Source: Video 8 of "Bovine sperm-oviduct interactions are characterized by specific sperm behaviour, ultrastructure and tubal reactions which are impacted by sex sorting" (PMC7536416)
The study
The authors open pieces of oviduct (ampulla) from cows in diestrus, collected after slaughter, keep them at 37 °C in HEPES buffer, add frozen-thawed conventional or sex-sorted bull sperm, and film how sperm and oviduct behave.

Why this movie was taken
It illustrates two measurements on the inner surface of the ampulla, in unstained greyscale transmitted light. Part 1 is for ciliary beat frequency: changes in grey-scale brightness over ciliated epithelial cells are converted to a frequency (methods: 40× water objective, 100 frames per second, 15 s). Part 2 is for particle transport speed: 2.8 µm polystyrene Dynabeads are tracked between oviductal folds (methods: 20× water objective, 120 frames per second, 15 s). A clock is printed top left; it may restart between parts. No scale bar is visible in the frames supplied. Whether sperm had been added in these recordings is not stated.

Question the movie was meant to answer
How fast do the cilia beat, and how do particles move along the inner surface of the ampulla?

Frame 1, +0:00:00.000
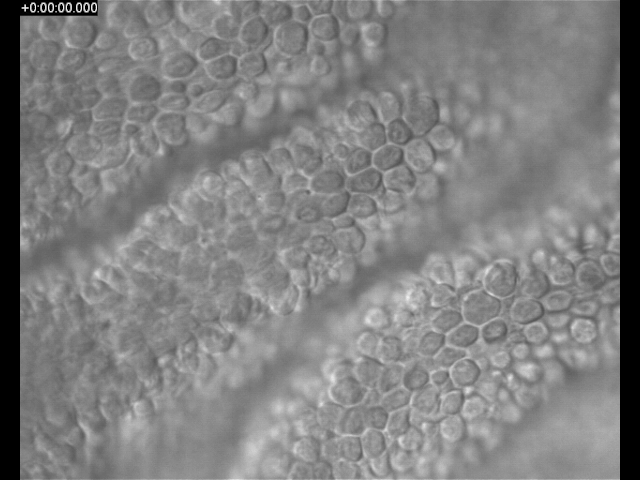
The inner wall of the ampulla is thrown into mucosal folds, and three of these ridges run side by side here, separated by darker, out-of-focus grooves only a few cells wide. Fluid and sperm could pass along them, whereas a cow's egg, about a tenth of a millimetre across, would have to ride over the crests. A single layer of ciliated and secretory cells covers the folds. In motile cilia generally, dynein motors slide the microtubule doublets against one another, bending each cilium. Coordinated strokes across many cells then push fluid along the surface, while secretory cells supply the fluid and its proteins. The first recording should probe that motor directly: each passing cilium alters the transmitted light over its cell, so the rhythm of brightness gives beat frequency. Bead tracking will later test what the beating accomplishes as transport.

At this moment the epithelium looks intact, with tightly packed, polygonal cell apices meeting at clear borders on the fold crests and rounded apices bulging into the grooves along the flanks. In cattle, secretory cells often protrude past the ciliated cells in the luteal phase, so some of these domes are probably secretory, though shape alone cannot prove it. Individual cilia are not resolved, and one still frame cannot show whether they are beating. I see no clearly identifiable sperm or beads.

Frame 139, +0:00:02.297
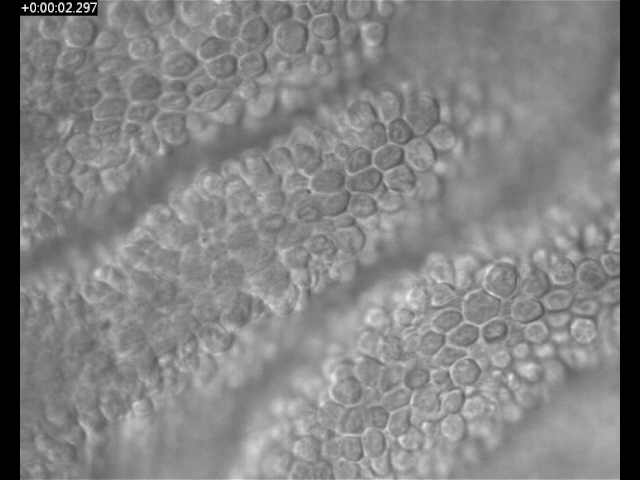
The epithelial sheet holds still while its cilia beat: at fixed spots the brightness rises and falls about nine times a second, a rhythm far too fast for muscle, secretion or drift. At the most rhythmic sites the middle value is 8.8 Hz, and most lie between 7 and 12 Hz. The movie's roughly 30 views per second are unevenly spaced, and their timing favours this over a faster rhythm near 21 Hz. The same cells keep their neighbours, outlines and positions for 2.3 s, so I see no smooth-muscle contraction, folding or cell shedding. The flicker sits in the fine grey texture of the narrow spaces between the sharply outlined apices and in the blurred fringe along the fold flanks, where soft bright patches shift and return without net displacement.

This pattern suggests that many of the smooth domes are secretory cells, with tufts of cilia from ciliated cells working in the gaps between them. About twenty strokes fit into this interval at each spot. Stroke direction is not resolved. With no recognisable bead or sperm carried along the grooves, transport remains untested here.

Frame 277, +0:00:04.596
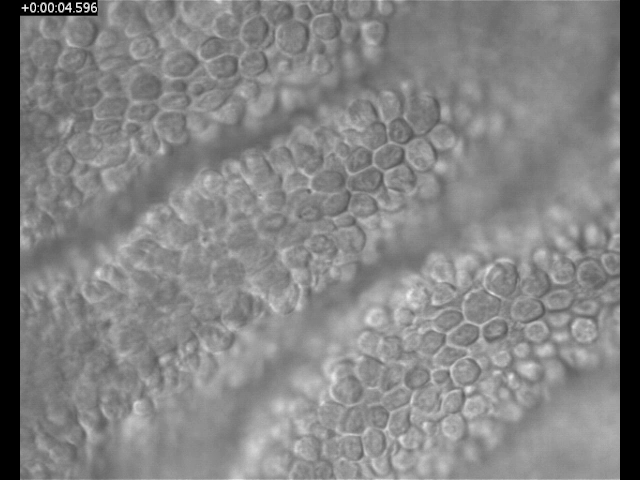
The epithelium stays in a steady state: cell outlines and neighbours are unchanged on all three folds, while the fine texture between the apices keeps flickering at the same rate, with a middle value of 8.7 Hz. On the fold nearest the lower edge, faint streaks change in the narrow spaces beside the smooth domes, whose own interiors stay almost constant. This supports the earlier reading that cilia are working between protruding, probably secretory, cells. It also means a useful beat-frequency trace should come from these gaps, because the domes themselves carry little rhythmic signal.

The tufts do not share one rate. One site on the middle fold beats near 6 Hz and another near 14 Hz, and each repeats its rate from the previous interval almost exactly. Some neighbours on the lower fold do agree, near 8.7 Hz. Frequency is therefore probably set within each ciliated cell, with at most local entrainment. Activity that persists for more than 4 s implies that these cells still supply ATP to their dynein motors, as expected of living tissue kept at 37 °C. No bead or sperm is seen travelling along the grooves, so nothing yet shows how much flow the beating produces.

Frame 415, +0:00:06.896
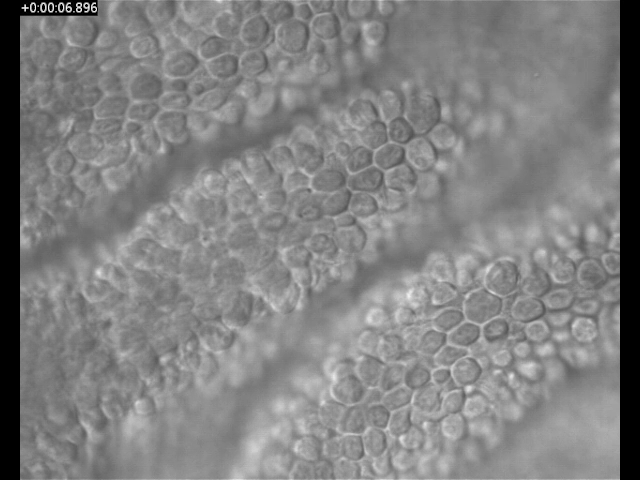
The epithelium remains in the same steady state. All three folds hold their position, the cells keep the same neighbours and outlines, and the fine streaks still flicker in the gaps between the smooth domes and along the blurred flanks facing the groove, again at about 8.7 Hz. The active sites and their individual rates are the same as before, which fits fixed tufts of cilia working in place rather than loose material drifting over the surface.

The domes beside these gaps do not visibly sway. Ciliary force is probably spent mainly on the surrounding fluid, while basal bodies anchored in the apical cytoskeleton and tight cell-cell junctions hold the sheet still. That stability matters for the measurement, because brightness changes over a fixed spot can then be assigned to cilia rather than to moving tissue.

One loose speck, far smaller than a cell and without a sperm's head or tail, comes into focus after about 5.5 s above the blurred tissue beyond the tip of the middle fold. It creeps slowly across, so fluid there moves or the speck is settling. A single slow particle of unknown depth does not test transport.

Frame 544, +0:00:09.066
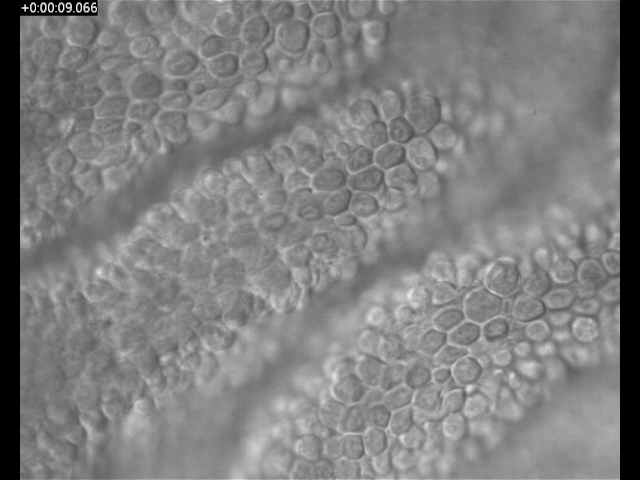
The epithelium stays in its steady state through 9 s: the cells on all three folds keep their places and neighbours, and fixed spots beside the domes keep beating at a middle rate of 8.9 Hz. The strongest flicker is on the fold nearest the lower edge. On the lower flank of the middle fold, thread-like streaks in a cleft among rounded apices take a different arrangement from view to view without leaving the spot, and they repeat slowly, at 5.6 to 5.9 Hz throughout the recording. This is probably a ciliary tuft seen partly from the side, because drifting mucus or debris should be carried away and would keep no rhythm.

The outline of the large dome next to this cleft looks sharper at some moments than others, but its edge has not advanced. I therefore read it as cilia passing over or beside the dome, not as swelling or secretion. The rate has not fallen over 9 s, so the ciliated cells show no fatigue. The small speck still creeps over the blurred tissue beyond the fold tip, where its changing contrast suggests that it is also changing depth. No sperm is seen being transported.

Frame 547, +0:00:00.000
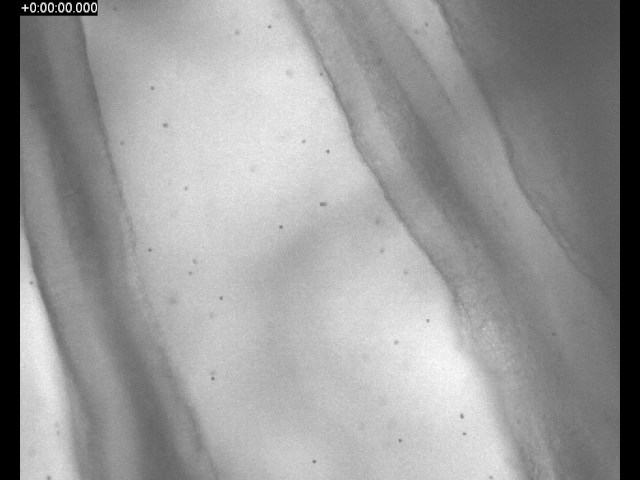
The recording now moves to the second measurement, transport, so the change from cells to long folds is a new, lower-magnification field and not something the tissue did. Two mucosal folds run roughly parallel, with a wide fluid-filled channel between them. Small dark particles, very probably the added Dynabeads, are scattered through it. Some are sharp and others blurred, so they lie at different depths; one elongated particle may be two beads stuck together.

Beads have no motor, so steady directed travel along the folds would report fluid flow, most likely driven by cilia on the fold surfaces. The folds' edges carry a fine, rough fringe where ciliated epithelium is expected, but cilia are not resolved. Flow driven from these walls should depend on a bead's distance from the epithelium, so both position and depth matter. This single view gives no direction or speed, and I see no clearly identifiable sperm.

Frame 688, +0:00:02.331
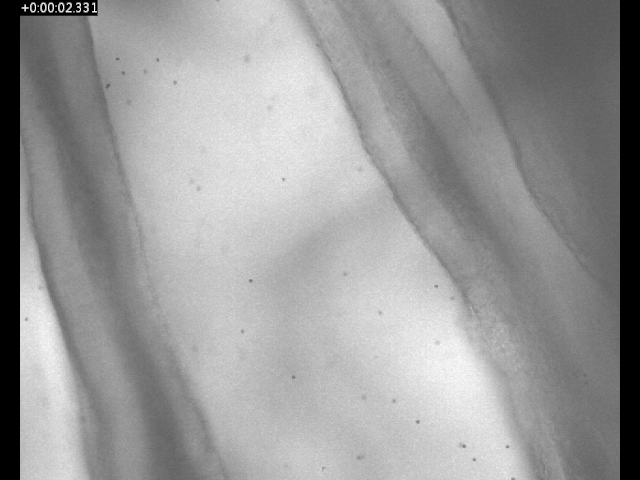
Fluid is flowing along the channel between the folds and carrying its contents one way, toward the channel's narrower end. Beads on both sides of the channel's midline, including the apparent joined pair, travel roughly parallel to the folds, and beads in the neighbouring grooves beyond both folds go the same way. Beads in mid-channel cover about 0.30 of the field height per second, but those beside the right-hand fold cover about 0.39. A crinkled strand, perhaps mucus or debris, passes close to that fold at a nearly constant 0.37. It keeps pace with the passive beads around it, so it needs no motility of its own.

This is the directed travel missing from the earlier recording. The probable driver is many cilia stroking in a shared direction. A stream pushed between still walls should be slowest beside them, so the faster edge suggests that the fold surfaces do the pushing and viscosity passes their momentum into the lumen. Strokes are not visible here, and residual flow from adding the beads remains an alternative.

The folds shift slightly together, far less than the beads move, so tissue drift cannot explain the transport. Which end faces the uterus is not shown.

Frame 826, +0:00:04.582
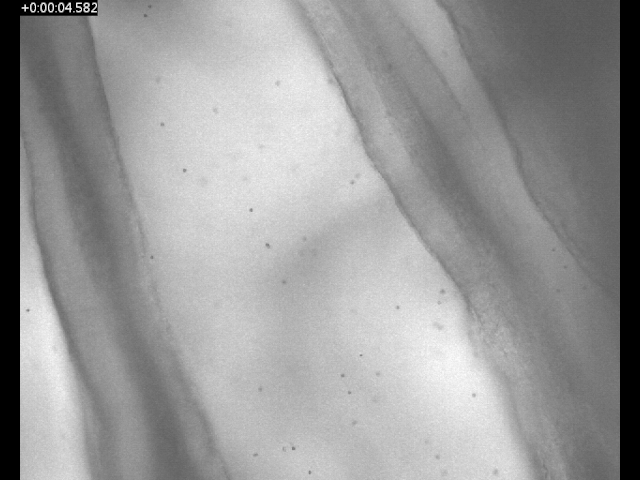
The fluid between the folds keeps flowing toward the channel's narrower end, so the tissue is carrying passive particles in a sustained stream rather than a passing surge. Mid-channel beads still cover 0.30 of the field height per second, exactly the earlier pace. Most beads now in view have entered since the previous note, while the folds have barely moved.

The speed is uneven across the channel in a telling way. Beads next to the right and left folds move at about 0.37 and 0.36, roughly a fifth faster than those in the middle, and none clearly reverses or circles. A pressure-driven stream between still walls would be fastest in the middle. The opposite profile favours a ciliated surface dragging fluid along both folds, though unknown bead depths weaken the comparison. As mid-channel beads near the narrower end they slow to about 0.2, while beads along the folds lose far less. Fluid there probably rises out of the opened channel, or the floor drives it less. Stirring left over in so narrow a space should fade quickly, so a steady pace makes residual flow less likely; slow bath currents remain possible. Neither cilia nor sperm are identifiable here, so this flow cannot yet be tied to the measured beat.

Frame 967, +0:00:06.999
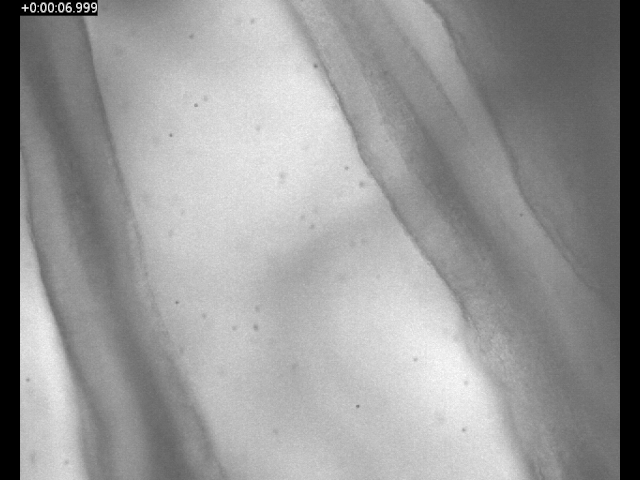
The tissue keeps a steady stream moving between the folds, and beads still head for the channel's narrower end after 7 s. Mid-channel beads again cover 0.30 of the field height per second, so the pace has not dropped. With a 2.8 µm bead as the only scale, this is very roughly 130 µm/s if a bead's dark core is its true width, or 80 µm/s if its whole blurred outline is. Published control ampullae of cows averaged 127 µm/s [PMC4832340].

Several beads now pass close to the right-hand fold. They follow its slanting edge at about 0.38, over a quarter faster than mid-channel, and none is seen sticking. Fluid beside a passive wall would be nearly stationary, so this strengthens the case that the ciliated surface propels it, although bead depth remains unknown. In the grooves beyond both folds, beads move the same way at 0.29 to 0.33. Such agreement probably reflects a shared ciliary stroke direction, set by planar polarity in ciliated epithelia generally, but a bath-wide current could also produce it. A bath current alone, however, would not be fastest beside the tissue.

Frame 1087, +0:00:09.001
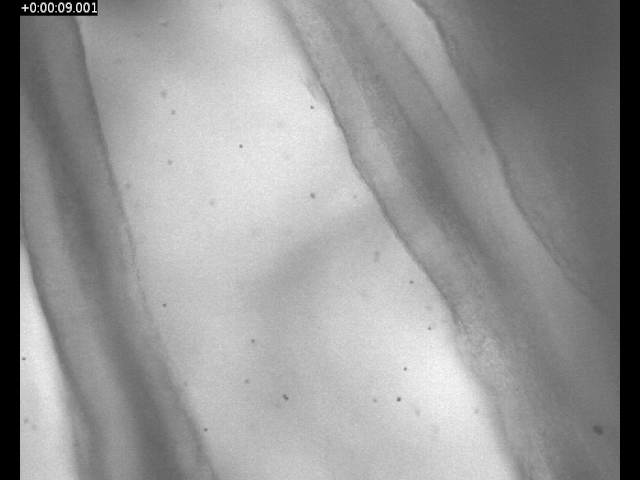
The ciliated surface still appears to drive a one-way stream toward the narrower end, fastest beside the tissue. Mid-channel beads hold 0.30 of the field height per second in the wider part of the channel, and beads beside the right-hand fold about 0.39. As before, mid-channel beads, including one bead or joined pair, slow by roughly a third as they near the narrower end, while the current along the fold does not. A sealed narrowing pipe would speed them up. This opened channel is not sealed, so fluid can probably escape upward, and drive from the tissue may vary from place to place.

A crinkled strand, probably mucus or debris, hugs the right-hand fold from about 8.4 s. It can be followed without a break and covers 0.54 of the field height per second, nearly twice the mid-channel pace, with a bead close behind it at nearly the same speed. Material almost touching the epithelium is thus carried fastest, as expected when cilia propel the fluid at their tips. The two folds drift together and the channel has narrowed by only about 3% since the start, with no change in bead speed, so muscular squeezing is an unlikely pump.

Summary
The ampulla's folded lining works as a surface pump. Ciliated cells bend their cilia with dynein motors, the strokes drag fluid along, and smooth domes between them are probably secretory cells. In the first recording (0 to 9.07 s), the cells on three folds kept their neighbours and outlines. Brightness flickered rhythmically at fixed spots in the gaps beside the domes and along the fold flanks, about nine times a second. Sites differed, from about 6 to 14 Hz, but nearly all kept their own rate throughout. This fits tufts of cilia beating in place on a stable sheet, although single strokes were not resolved. One small speck crept past from about 5.5 s.

In the second recording, at lower magnification, passive beads moved one way, toward the channel's narrower end, from 0 to 9.0 s, at an unchanging pace and with no clear reversal. Beads in the grooves beyond both folds went the same way. Flow was fastest beside the folds and slowest in mid-channel, where beads slowed further near the narrower end. The folds drifted slightly and the channel narrowed by about 3%, so cilia are the likely drivers. No sperm were identifiable.

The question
The movie answers both halves. At the most rhythmic sites the middle beat frequency is 8.8 Hz, with most between 7 and 12 Hz. The movie shows only about 30 of the camera's 100 views per second, so a few faster sites could be missed or misread. Published control ampullae of cows beat faster, near 17 to 20 Hz [PMC4832340].

Particles travel at 0.30 of the field height per second in mid-channel, 0.36 to 0.39 beside the folds, and up to 0.54 for a strand hugging the right fold. Using bead diameter as the only scale, mid-channel speed is very roughly 80 to 130 µm/s. Bead depth, the missing scale bar and possible bath currents limit this, and the anatomical direction is not shown. Published work in the bovine ampulla found flow toward the uterus [PMC4832340].

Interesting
First, flow is fastest at the tissue: beads beside either fold outran mid-channel beads in every interval, and the strand moved nearly twice as fast. This is the reverse of pressure-driven flow and points to propulsion from the wall. I am fairly confident of the pattern, less of its cause. Depth-resolved tracking, before and after a dynein inhibitor such as ciliobrevin, would test it.

Second, every mid-channel bead followed into the narrower end slowed, by about 40%, while beads along the folds slowed much less. Fluid may escape upward from the opened channel, or the floor may drive it weakly. The slowing is clear; the cause is a guess. Mapping bead depth and beat frequency over one region would help.

Third, each ciliary tuft held its own frequency, differing by about 0.1 Hz between intervals but by about 2 Hz between sites, while the beads moved as one stream. Transport may therefore need a shared stroke direction more than a shared rate. The rates are well supported; the link to flow is a guess, because the two were filmed in different fields. Filming beads and beating over the same cells would test it.

